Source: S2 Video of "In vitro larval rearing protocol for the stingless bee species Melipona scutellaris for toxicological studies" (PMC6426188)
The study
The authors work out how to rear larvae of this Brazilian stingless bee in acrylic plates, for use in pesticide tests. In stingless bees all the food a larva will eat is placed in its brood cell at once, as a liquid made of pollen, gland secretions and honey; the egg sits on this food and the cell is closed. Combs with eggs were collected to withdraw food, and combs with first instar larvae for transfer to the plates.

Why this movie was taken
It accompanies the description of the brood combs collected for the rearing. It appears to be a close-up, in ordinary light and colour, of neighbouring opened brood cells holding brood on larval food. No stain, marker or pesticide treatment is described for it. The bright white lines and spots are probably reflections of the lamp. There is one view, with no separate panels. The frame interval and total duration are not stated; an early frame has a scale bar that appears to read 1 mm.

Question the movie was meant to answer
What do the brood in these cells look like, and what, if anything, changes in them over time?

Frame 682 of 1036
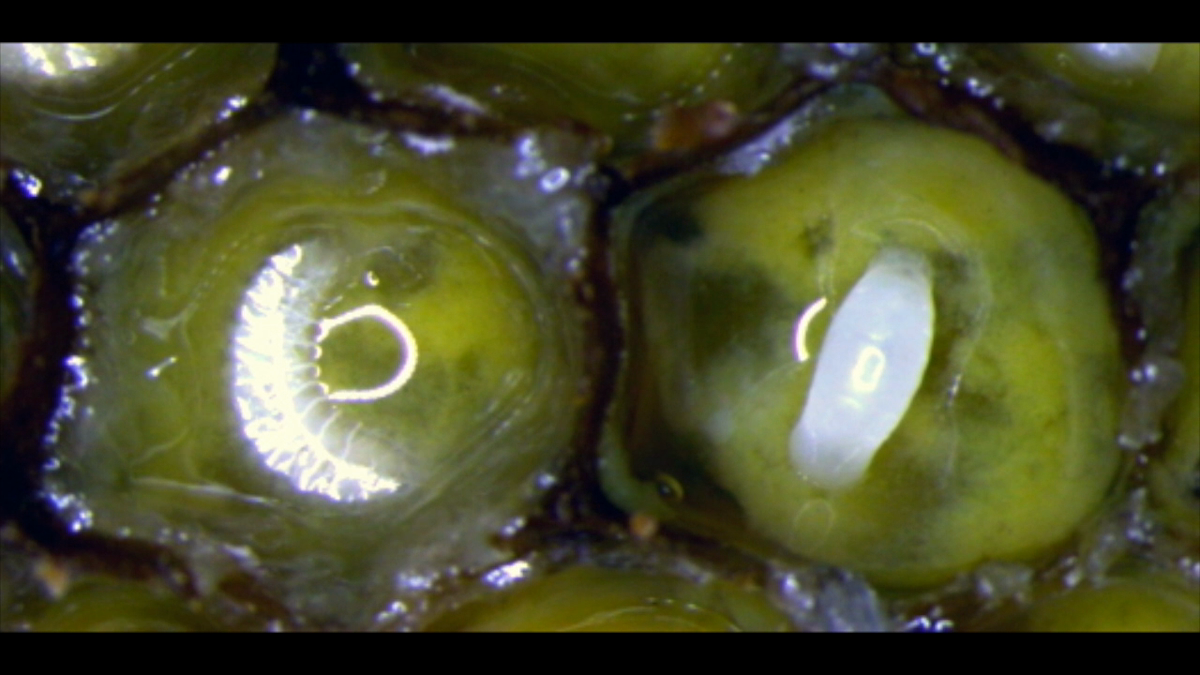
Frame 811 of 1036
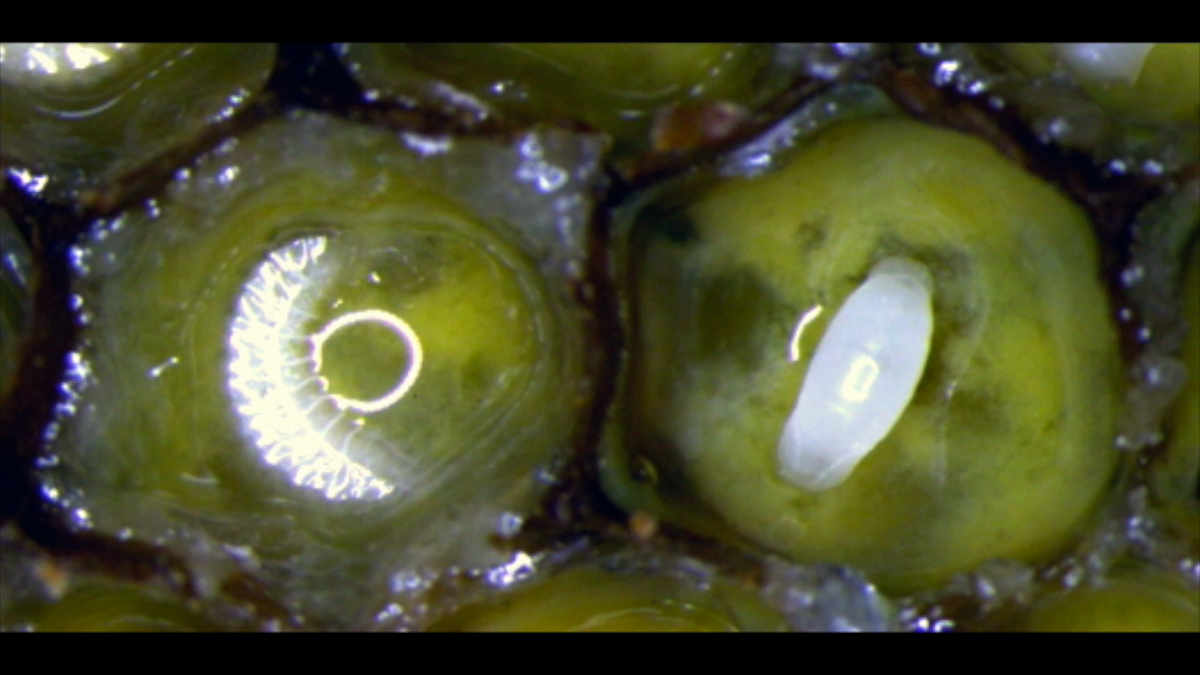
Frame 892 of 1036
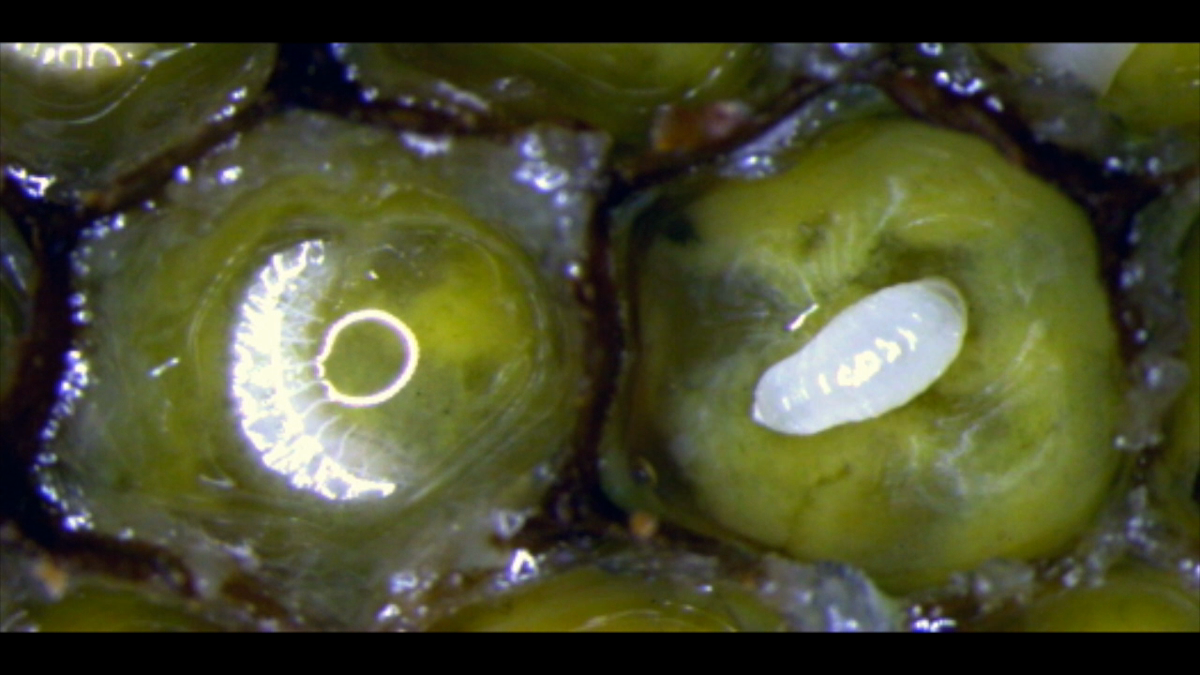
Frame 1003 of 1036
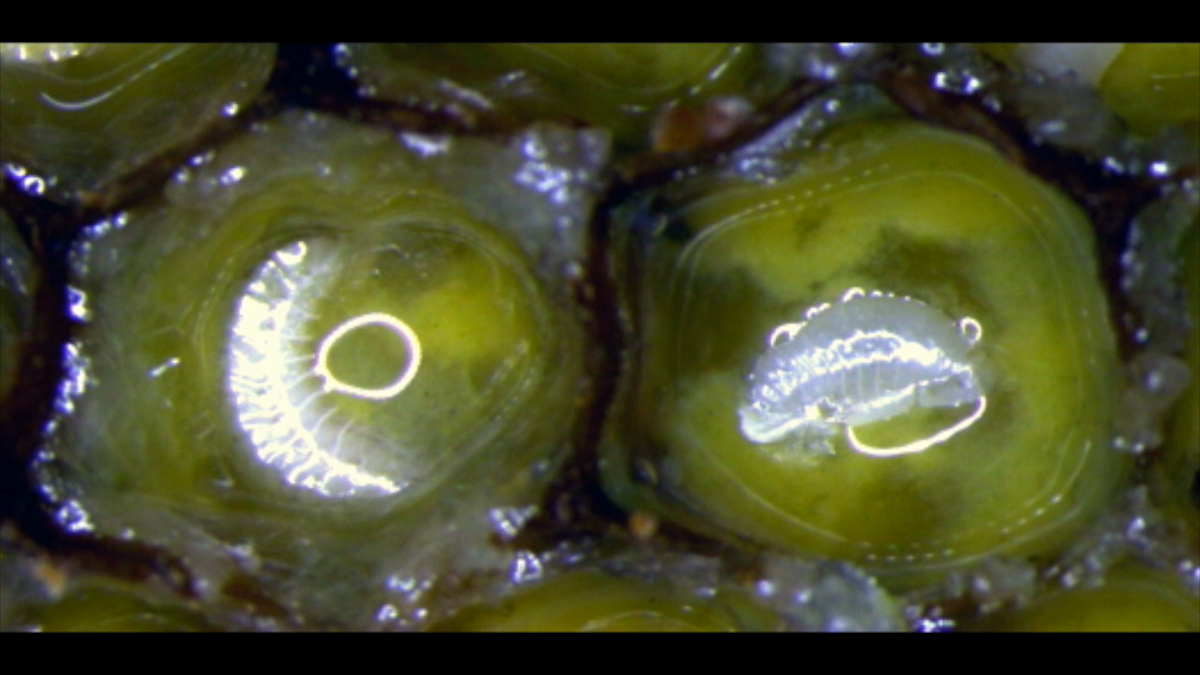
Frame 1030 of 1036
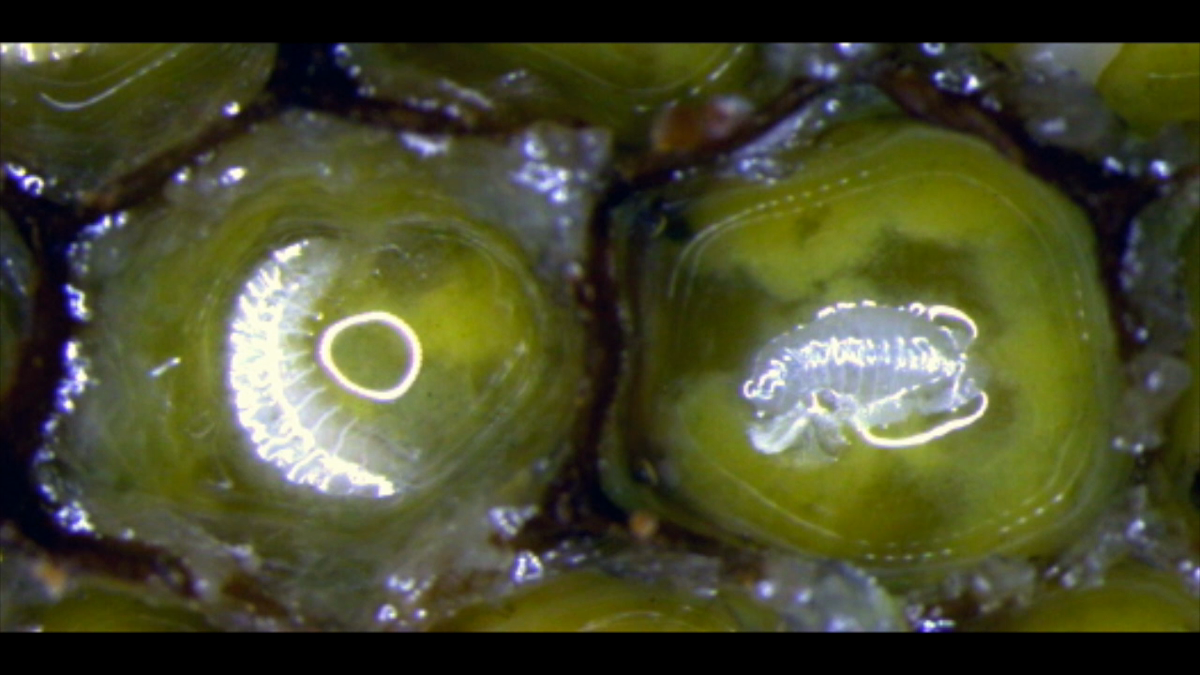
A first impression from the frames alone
Probable hatching in which the covering comes off as a coherent pleated sheet and is left beside the larva. Frames: a smooth, opaque, faintly banded body is replaced between consecutive images by a translucent, fully folded larva of similar length with a crumpled sheet attached near one end. Established: honeybee chorion is described as disintegrating, whereas in many solitary bees it splits and stays around the first instar (PMC5570067, which calls for work on stingless bees). Inference: this stingless bee may hatch in a way closer to the solitary type. The sheet could be chorion, embryonic membrane or both.

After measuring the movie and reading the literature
Stingless bee hatches, leaving crumpled sheet beside it
In the one hatching filmed, a stingless bee egg becomes a folded larva with a crumpled sheet beside it between two consecutive pictures, but the cloudy skin on its food clears in the same picture, so the sheet may be eggshell, inner membrane, food skin or a mixture.

What the sheet is made of cannot be settled from this movie: the remnant was not examined by microscopy, the food surface was not labelled, and no picture was taken while it was shed. What is seen is one hatching in one cell.

The movie holds each picture for about ten frames, so only about 104 distinct pictures exist and the interval is not given. Between frames 979 and 981 a white, segmented body becomes a translucent, folded larva. It is by far the largest change in that cell, while the walls and the left cell stay as they were. A pleated sheet beside a white lobe at the left end, and a thin flap at the right end, are there in all six pictures that follow. The authors title the file 'Ecloding egg'.

Before the jump the body's axis swings by about 60 degrees, unevenly and mostly late. Its segments show from about frame 845, so the covering was already thin or transparent. A clear dome stands off its right end, with a gap in the last picture. This favours an egg covering as part of the sheet.

One measurement cuts the other way. A pale haze on this cell's food drops at four of four sites in the same step, a joint fall of 107 against 13 for the next largest, with five control sites unchanged or slightly up. A surface skin may have broken and been gathered, or been wetted. Yet the haze had peaked earlier at three sites, two sites stay above their starting values, and haze also rose in the left cell, so haze alone is not a sign of hatching. The upper rim reflections hardly changed. I give about 60% to a sheet that includes egg covering and about 30% to mainly food skin, which the first reader named as refuting.

The left larva also has remnants near both ends, one fading early and one persisting faintly, but its hatching was not filmed. A third larva is cut off, and S1 has no hatching.

The comparison with solitary bees does not follow. Their chorion splits along the sides and loosely covers the larva; the honeybee's breaks up and leaves a membrane that later disintegrates. No side split is seen here, and shell cannot be told from membrane. That survey has no stingless bees and asks for them. My searches found no account of stingless bee hatching, but reach only open papers. What remains new is a single record of a known kind of event.

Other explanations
1) Sheet mainly collapsed food-surface skin, about 30%. For: haze wrinkled around the turning body and cleared at 4 of 4 sites in the step in which the sheet appears. Against: a clear envelope was present at the egg's end; haze could also clear by wetting; haze loss was uneven and had begun to fall at some sites earlier. 
2) Honeybee-like hatching, with chorion already gone and the last layer being the inner membrane, about 35% (overlaps the best explanation). For: segments show through from about 845; the honeybee leaves a thin transparent membrane that then breaks down. Against: chorion loss was not seen, and the fading left flake may have sunk. 
3) Moult skin, under 5%: no larva had been free before. 
4) Human intervention such as a drop or a lifted skin, about 5%: walls and controls unchanged, but the unfilmed interval cannot exclude it. 
5) The white lobe is the head rather than shell: open (template scores 0.68-0.91 for the lobe).

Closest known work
Nearest, opened: PMC5570067, hatching in solitary, parasitic and honey bees. Same: a covering is split, torn at the front or broken up, embryos turn before hatching, and the honeybee keeps a thin membrane for a time. Different: it has no stingless bee data and names them as worth study; here the visible body axis swings about 60 degrees in the picture plane. Left as new: one filmed stingless bee hatching with a remnant and clearing food skin. 
PMC12505272 (passages opened): honeybee embryo imaging up to hatching; those passages describe no shed sheet. PMC4786423 (abstract only): beetle membranes rupture and withdraw, in late embryogenesis.

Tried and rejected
Splice, bump or refocus: rejected. Lamp or white-balance change: rejected, five control sites change by 0 to +3. Template tracking of sheet, lobe and flap: scores 0.42-0.91, inconclusive. Flake contrast: contaminated by glare, so its fading rests on eye inspection. Third larva at the top left: cut off. Scale bar: not measured reliably, so lengths are in pixels.

